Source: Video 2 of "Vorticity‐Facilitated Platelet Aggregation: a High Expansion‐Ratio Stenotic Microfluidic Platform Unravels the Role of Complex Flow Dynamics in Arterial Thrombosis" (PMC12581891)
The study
The authors perfuse human whole blood from healthy donors, anticoagulated, through PDMS microchannels coated with recombinant von Willebrand factor. Each channel narrows from 200 µm to 40 µm (70 µm high) and widens again. The contraction angle is fixed at 30°; the expansion angle β is varied to change vorticity (local fluid rotation). They test how this relates to platelet aggregation.

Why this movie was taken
It compares three geometries at the same input shear rate, 2,000 s-1. After a title card, three panels appear side by side: β = 30° (left), 90° (middle), 150° (right). Imaging is differential interference contrast (DIC), greyscale, with no fluorescent marker; the methods give a 20× objective focused 30 µm above the coverslip. The 30° contraction is on the right of each panel and the β expansion on the left, so flow should run right to left (inferred, not labelled). Perfusion lasts 300 s; printed clocks are min:s. Scale bars are unlabelled in the movie (50 µm in the matching figure).

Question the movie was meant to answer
Do platelets aggregate in these channels, where and when, and does this differ with expansion angle?

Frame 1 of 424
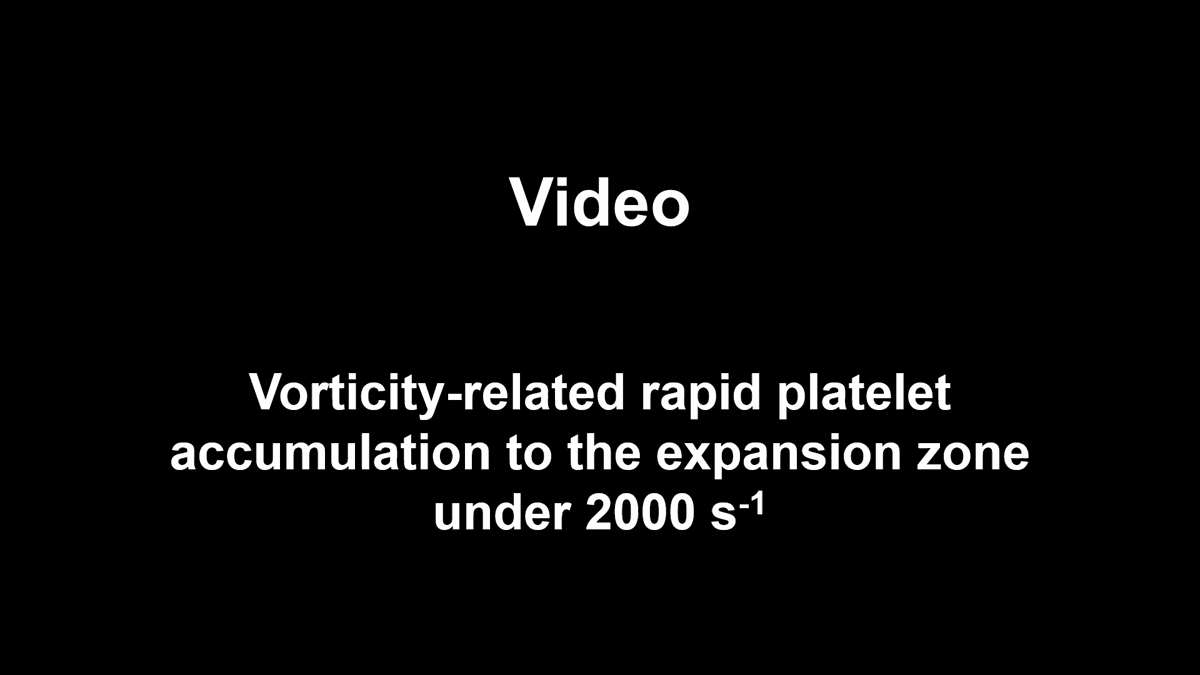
The system is flowing human blood meeting a wall coated with von Willebrand factor (VWF), in a channel that narrows like a diseased artery. From other work, red cells crowd the core of the stream and push platelets toward the wall. There, high shear stretches VWF and exposes its A1 domain, which platelets catch through GPIbα. These bonds form and break quickly, so platelets slow and roll. Signalling through GPIbα then activates integrin αIIbβ3, which holds platelets firmly and links them to one another through VWF or fibrinogen, letting an aggregate grow.

A stenosis adds acceleration at the throat and deceleration beyond it. Where the channel widens abruptly, flow can separate from the wall and rotate, probably keeping platelets longer near the surface and near each other. Holding the inlet and input shear fixed while changing the expansion angle tests whether that outlet flow governs where aggregates form and how fast.

No blood is visible yet: this frame is a title card, so the state of the platelets is unknown. Its wording, "vorticity-related rapid platelet accumulation to the expansion zone," is the authors' conclusion, to be checked against the movie. Without a platelet marker, aggregates will have to be recognised by texture, persistence and growth at the wall.

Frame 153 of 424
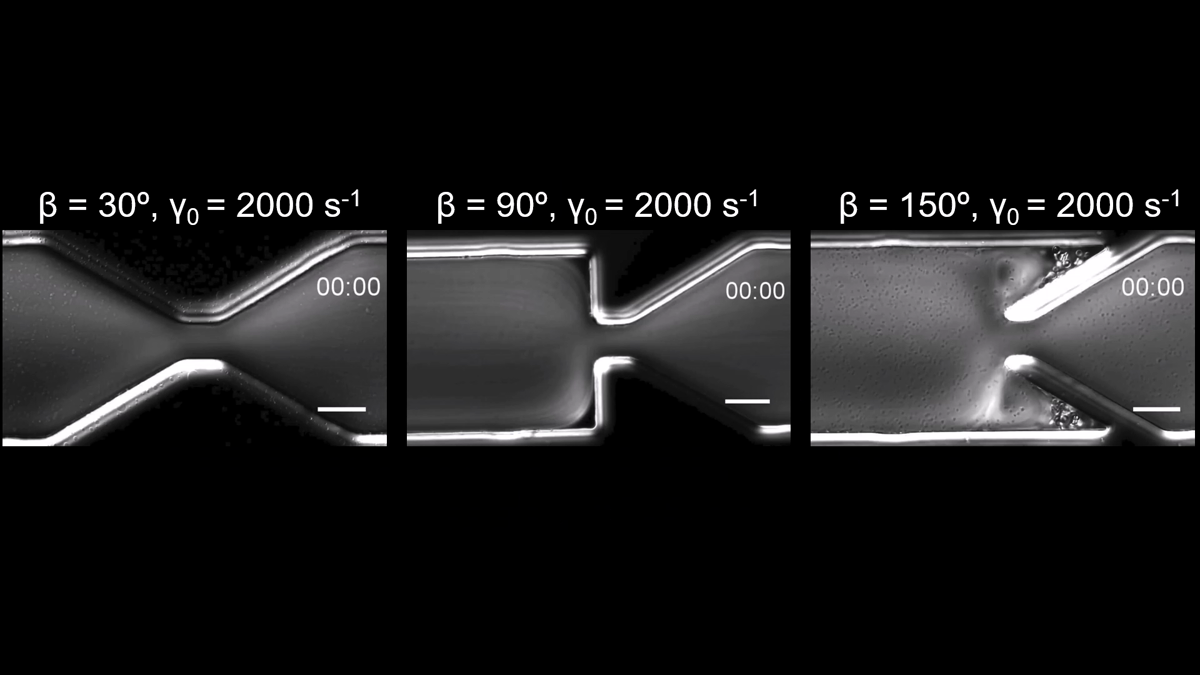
Blood is already flowing in all three channels at 00:00, so this is the baseline. Moving red cells blur into smooth grey because they pass too fast to resolve. The outlet sets the flow pattern: at β = 30° the stream looks smooth as it spreads, at 90° curved streaks hug the corners behind the step, and at 150° swirl-like textures fill both sides just past the throat, consistent with separated, recirculating flow.

Only at 150° are individual cells resolved, clustered deep in both acute pockets behind the throat, so they must be slow or stationary. Many are rings about 7 µm across by the assumed 50 µm bar. That fits red cells, perhaps with some leukocytes, better than single 2–3 µm platelets. They were probably carried in as the channel filled and left in near-stagnant fluid, so I would not call them a thrombus. No clear platelet aggregate is visible in any channel; growth from here would be the evidence.

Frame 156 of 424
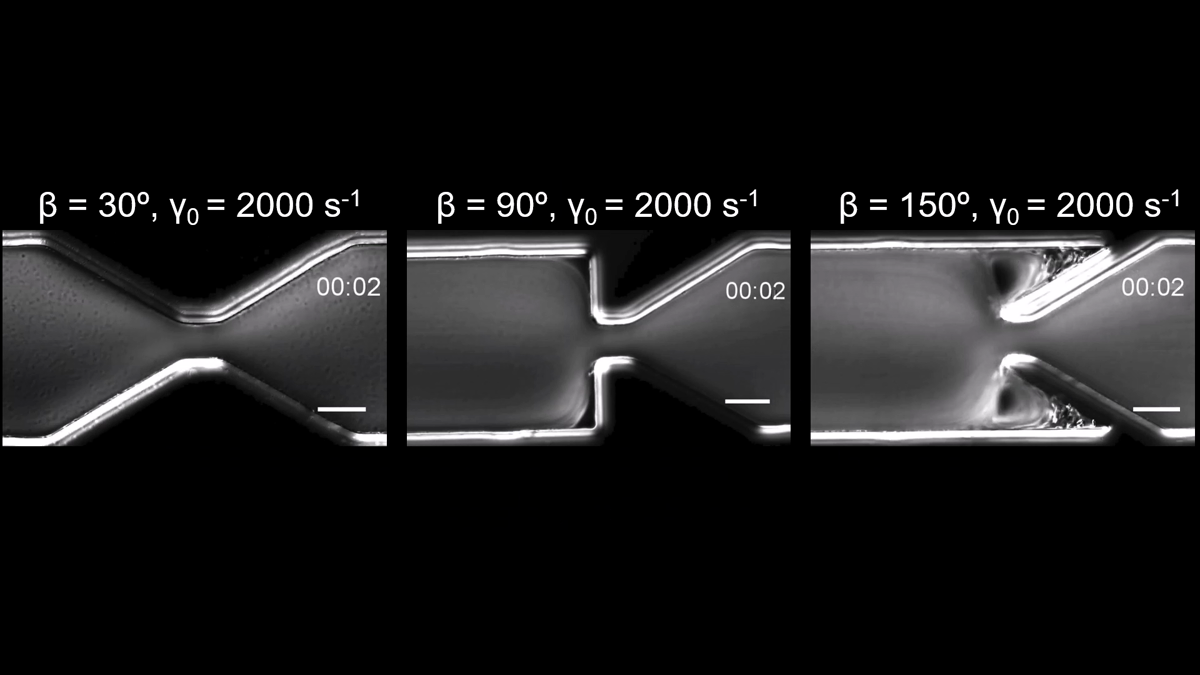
At β = 150°, the blood behind the throat is now clearly recirculating: each side holds a closed eddy with a dark core and curved streaks around it. The cells deeper in the pockets have shifted and some look smeared, so they are being stirred slowly by the eddy's edge. That supports loosely trapped blood cells rather than a firm thrombus.

The eddies look sharper partly because focus changed. The scattered specks at 150° vanished together, while those at 30°, present since 0:00, flipped from bright to dark, as objects do when focus passes through them. They therefore stay put while only the focal plane moves. Platelets caught on the VWF-coated floor remain possible, but at 30° similar mottling also extended over the solid wall, where no blood flows, so surface texture or debris is likelier.

Small tufts now sit on both downstream lips of the throat at 150°, with a fainter speck on one lip at 90°. Platelets could be catching VWF there, where fast flow separates from the wall, but refocusing could also have revealed them. Persistence and growth must decide. The 30° outlet shows no aggregate.

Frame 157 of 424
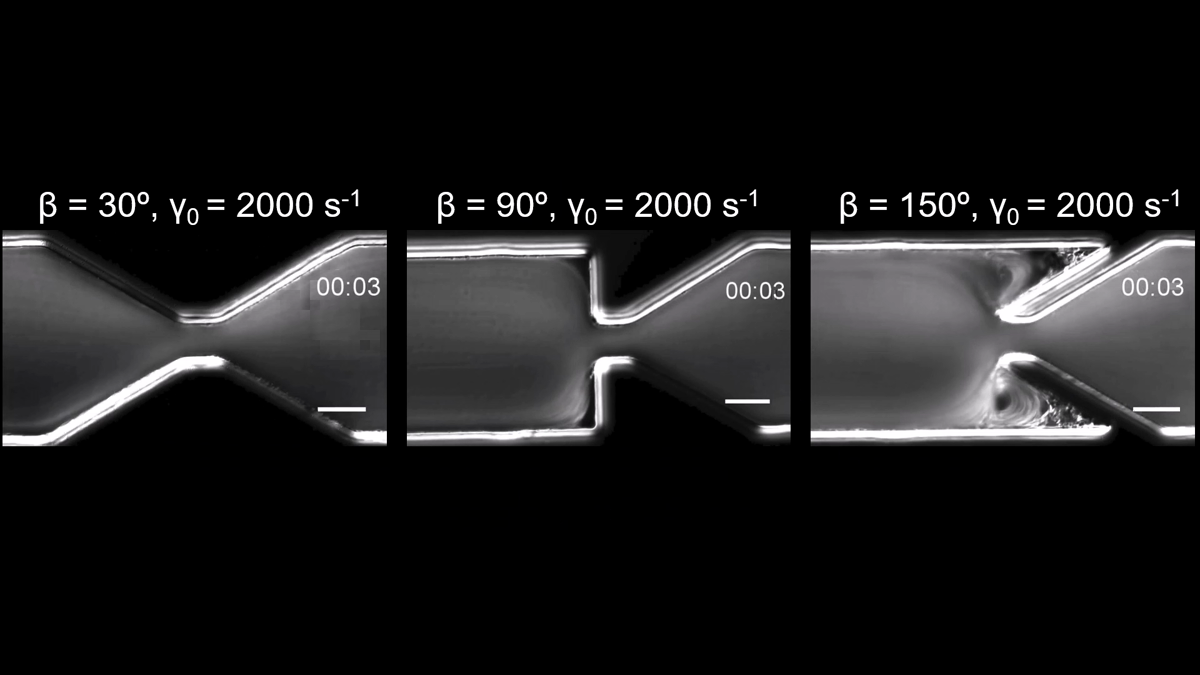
At β = 150°, blood cells keep circulating behind the throat, and the two eddies now look different. In one, nested rings surround the dark core, as expected if cells repeat closed orbits instead of leaving with the stream. In the other, the core has given way to a broad curved band and the resolved cells now lie mostly in the deepest corner. The eddy may have swept some of them away, which would fit loose trapping, but a focus change could also hide them. The opposite pocket still holds many cells, in a changed arrangement.

The material on both 150° lips persists for this second without convincing growth, so early platelet capture remains possible but unproven. The pale patch below one lip merges with the swirling blood and cannot be called an aggregate.

At 30°, the specks vanished as focus moved on into the channel. Anything fixed to the floor would disappear this way, so the loss says nothing about whether they were platelets and is not detachment. Neither 30° nor 90° shows clear aggregation.

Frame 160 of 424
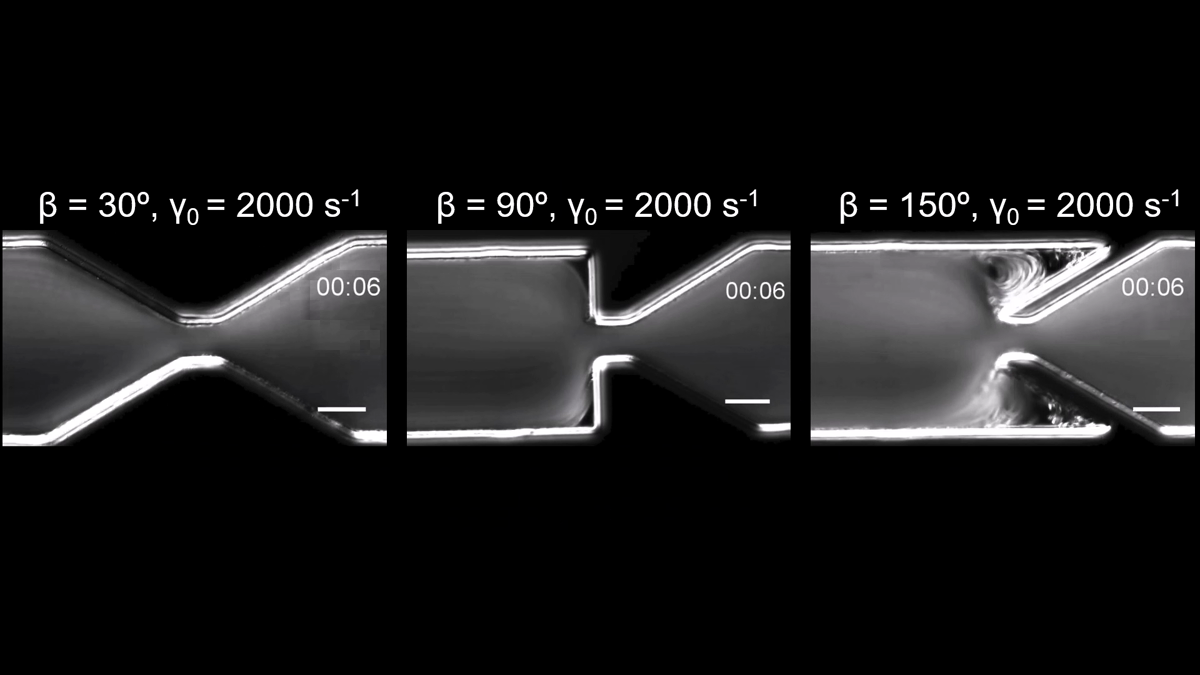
At β = 150°, platelets are probably beginning to build aggregates on both downstream lips of the throat. The small tuft on one lip has lengthened over three seconds into lumpy material reaching along the edge of the eddy, and granular material has appeared below the other lip, which looked smooth before. Progressive change at a fixed site favours adhesion over passing cells, although DIC cannot identify platelets and swirling blood blurs the margins. Platelets leaving the high-shear throat probably catch VWF there, then recruit others carried past or returned by the eddy.

The eddies have exchanged appearances: one gained bright nested streaks while the other lost its rings and dark core. My earlier picture of cells repeating closed orbits was too steady; the eddies fluctuate and may exchange cells with the main stream. The ring-losing eddy's pocket also holds fewer resolved cells, again consistent with loose trapping.

The 30° and 90° outlets show no convincing growth.

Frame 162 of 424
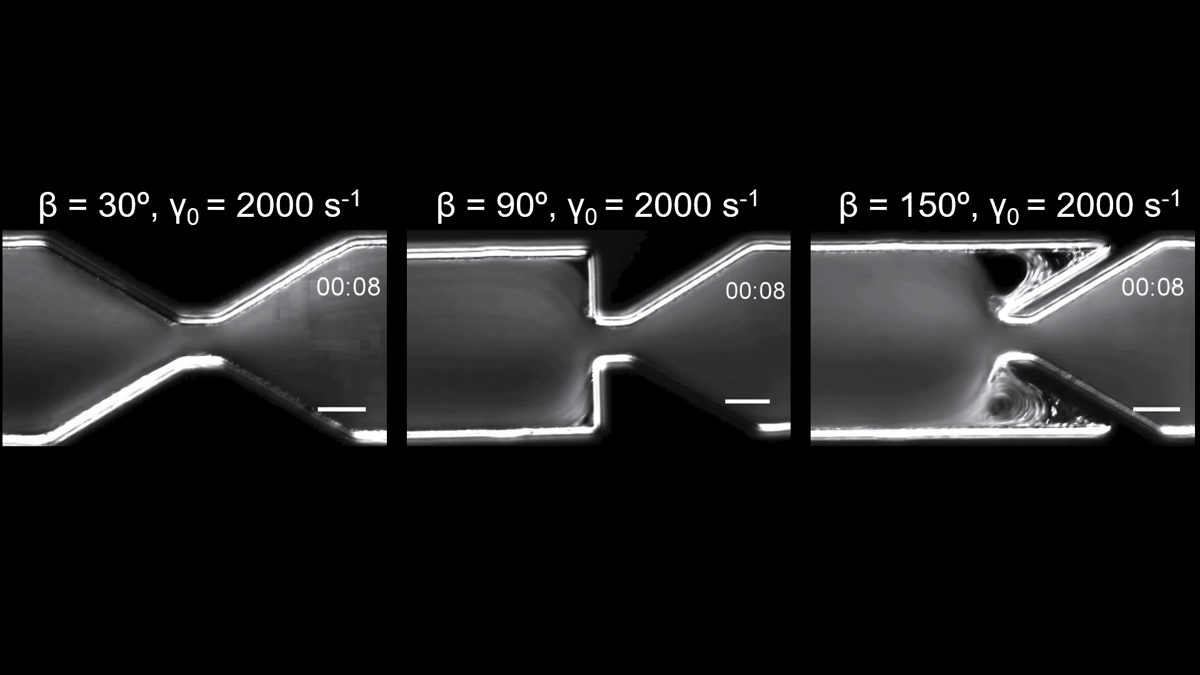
At β = 150°, the throat lips probably hold small platelet aggregates, now easier to separate from moving blood. As one eddy's core darkens, a compact granular knob remains at its lip, and a ragged strip still hangs from the other. Their persistence while the surrounding flow changes supports adhesion to VWF, but neither has clearly grown. The longer reach and broader pale texture I counted as growth at 6 s were probably partly swirling cells.

The darkened core expanded over two seconds into a smooth void with cells streaming around its inner side, while the other eddy regained nested rings around a small core. The void is probably plasma with few red cells, perhaps drawn from the red-cell-poor wall layer at the throat. Since that layer is typically platelet-rich, it could feed the lip, though platelets are not resolved.

Tiny specks at the 90° lip and beside the 30° throat are too brief to call aggregates.

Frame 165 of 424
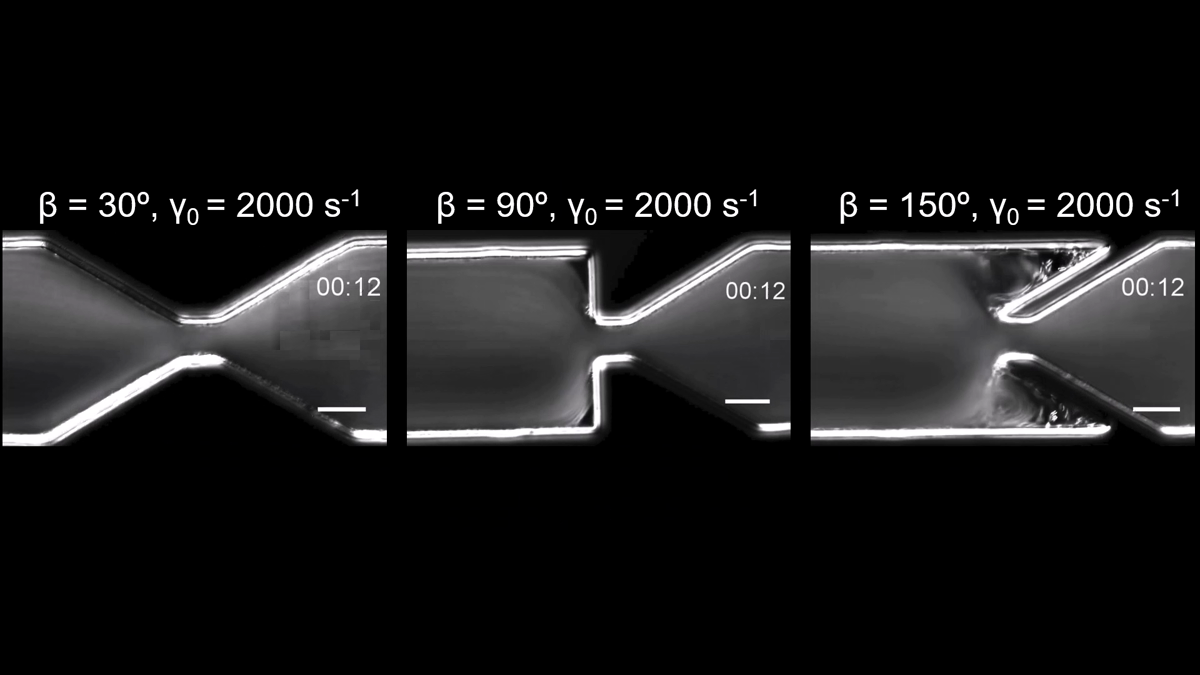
At β = 150°, the eddies are exchanging cells with their surroundings while material stays anchored on both throat lips. The cell-poor void seen at 8 s shrinks by 10 s, is invaded by curved cell streaks by 11 s, and holds only diffuse wisps by 12 s. Red cells probably mixed into the plasma-rich core from its edge, so each eddy is a leaky compartment that could repeatedly bring fresh platelets past the lip. The opposite eddy kept its nested rings until 11 s, then blurred; disturbed orbits or a focus change could explain this.

The granular knob on one lip and the lumpy deposit on the other outlast these changes, which strengthens the case for platelets held by VWF. Neither shows net growth: their outlines fluctuate, and the ragged strip looks shorter and more beaded, so loosely held pieces may have been shed or it may partly have been passing cells.

At 90°, the speck seen at 8 s is now a small granule that stays on the step beside the throat from 10 to 12 s, so it is more likely attached platelets than passing cells. The 30° outlet still shows no convincing growth.

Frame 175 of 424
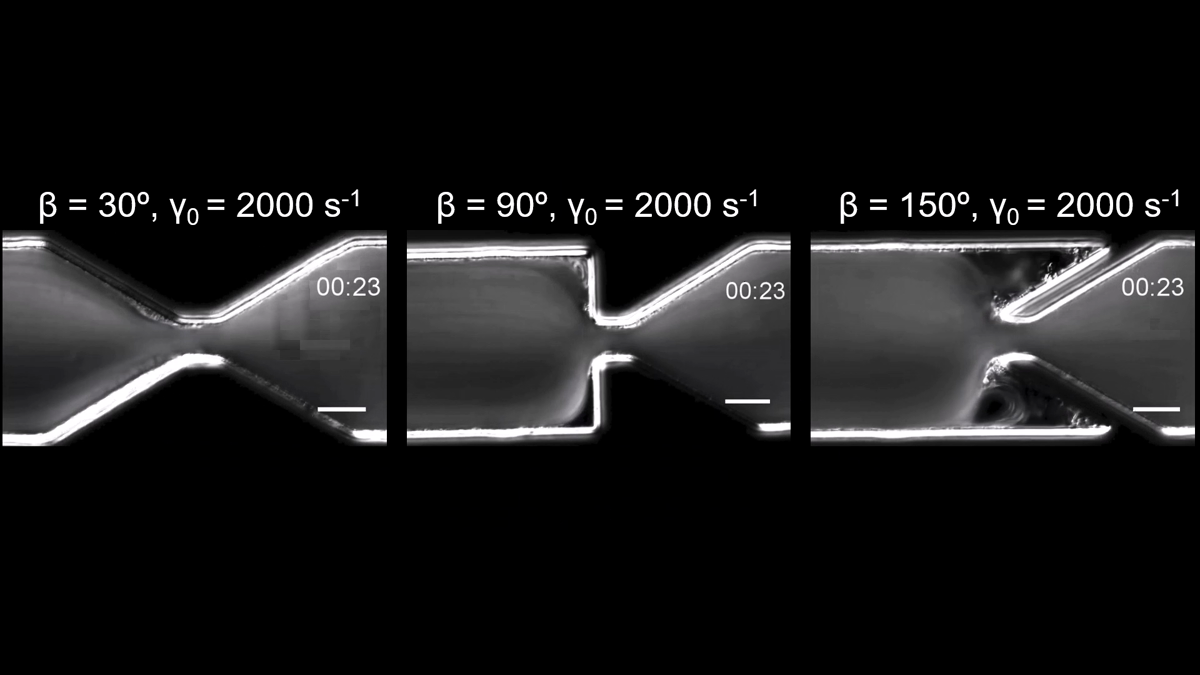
At β = 150°, platelets are now probably recruiting others into growing aggregates on both throat lips. The granular knob on one lip thickens stepwise from 14 s and by 23 s is a coarse, lobed mass hanging toward the eddy. The deposit on the other lip also becomes denser and reaches into the outlet. Unlike the earlier fluctuations, this gain persists across successive moments as the flow patterns change. Growth on the sheltered side fits platelets captured on VWF at the lip, then joined by others where shear falls, probably through αIIbβ3.

Platelets are also probably aggregating at 30°, without any visible eddy. A granular layer appears just past the throat on one expansion wall at 18 s and thickens by 23 s into a low bump roughly 10 µm high and 70 µm long. It grows steadily while the channel walls stay equally sharp, so refocusing does not explain it.

The 150° eddies keep fluctuating: one holds a dark, cell-poor core while the other loses its rings. Fewer bright cells remain in the pockets, mainly along the walls, suggesting the loose ones are being washed out. At 90°, the small granule on the step persists with little growth.

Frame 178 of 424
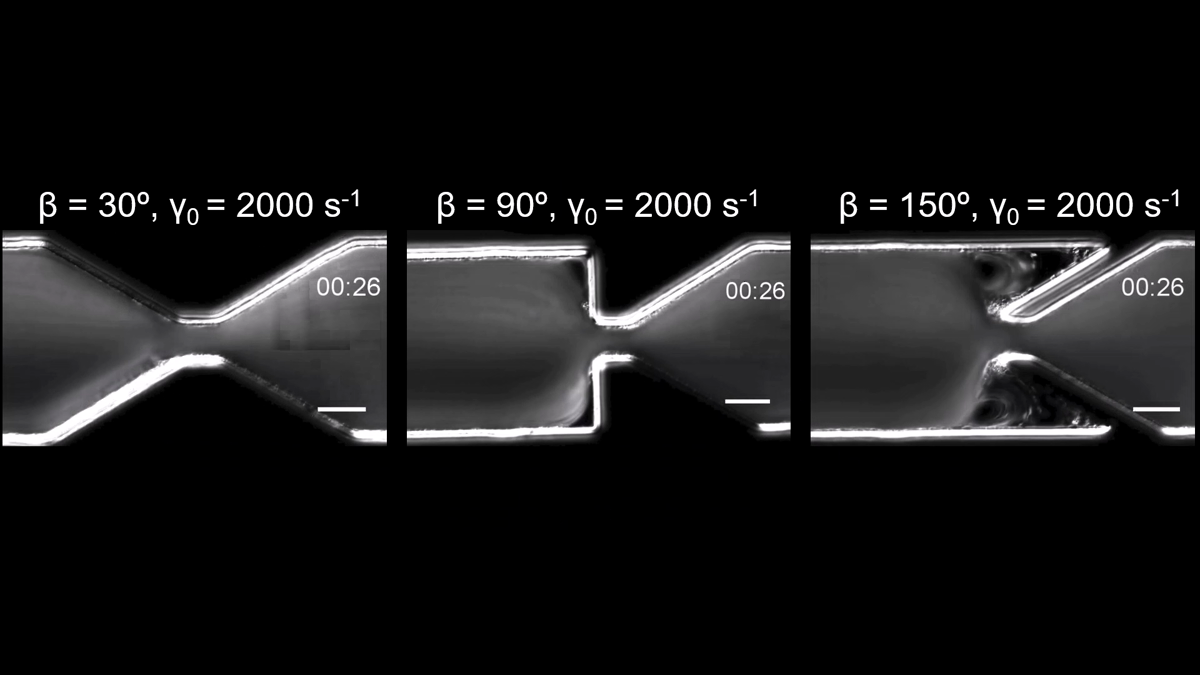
At β = 150°, platelets in the outer part of one lip aggregate are probably only loosely held. The lobed mass, hanging from the lip where the outlet jet meets the eddy, lengthens until 24 s. By 25 s its far end is gone, leaving a granular base and, by 26 s, a faint trailing edge. New platelets held mainly by brief GPIbα–VWF bonds could be torn away by the jet, while those at the base are better secured. No fragment is seen leaving, so a focus change or compaction remains possible. This tempers my claim of net growth at 23 s: the base persists, but the gain at the tip was not kept. The opposite lip's deposit persists with fluctuating outlines.

At 30°, the platelets fail more completely: the wall bump, still present at 25 s, is gone at 26 s, leaving almost bare wall. With no sheltered corner, the whole deposit faces the accelerating-then-slowing stream. A row of granules holds on the opposite expansion wall.

The 150° eddies keep exchanging cells: one empties to a dark core by 25 s and regains nested rings by 26 s, while the other's core swells, then shrinks. Fewer cells line one pocket, consistent with continued washout. A small granule persists beside the 90° throat.

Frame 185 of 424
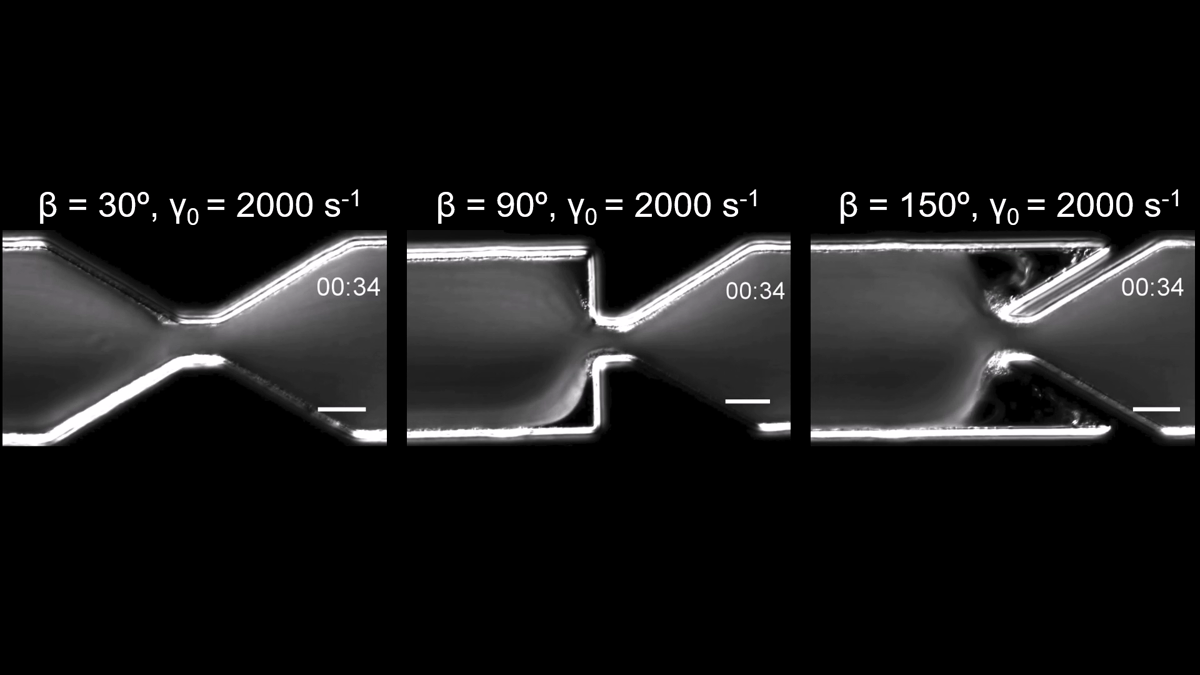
At β = 150°, platelets are probably consolidating at both throat lips. After the apparent loss at 25 s, the shortened aggregate base regains a granular, rounded underside by 27 s and keeps it to 34 s. The opposite deposit also stays dense and coarse. Their outlines still fluctuate, so the gain is modest. Staying compact in the same jet would fit αIIbβ3 binding the inner platelets together more securely, though the bonds are not visible.

The eddies now carry fewer resolved cells: one appears almost empty at 27 s, refills with nested rings at 28 s and 33 s, then darkens again by 34 s. Red cells therefore probably enter in bursts rather than steadily, leaving mostly plasma between them.

At 90°, one step corner becomes a larger, sharply bounded dark pocket, probably cell-poor fluid separated from the stream. From 31 s a thin granular layer coats the adjoining throat wall, so platelets are also adhering inside the constriction, where shear is highest.

At 30°, the granular row on one expansion wall holds until 32 s, lifts into the stream as blurred material at 33 s and is gone by 34 s, as a new clump starts on the opposite wall. Platelets there seem to attach and leave in short cycles.

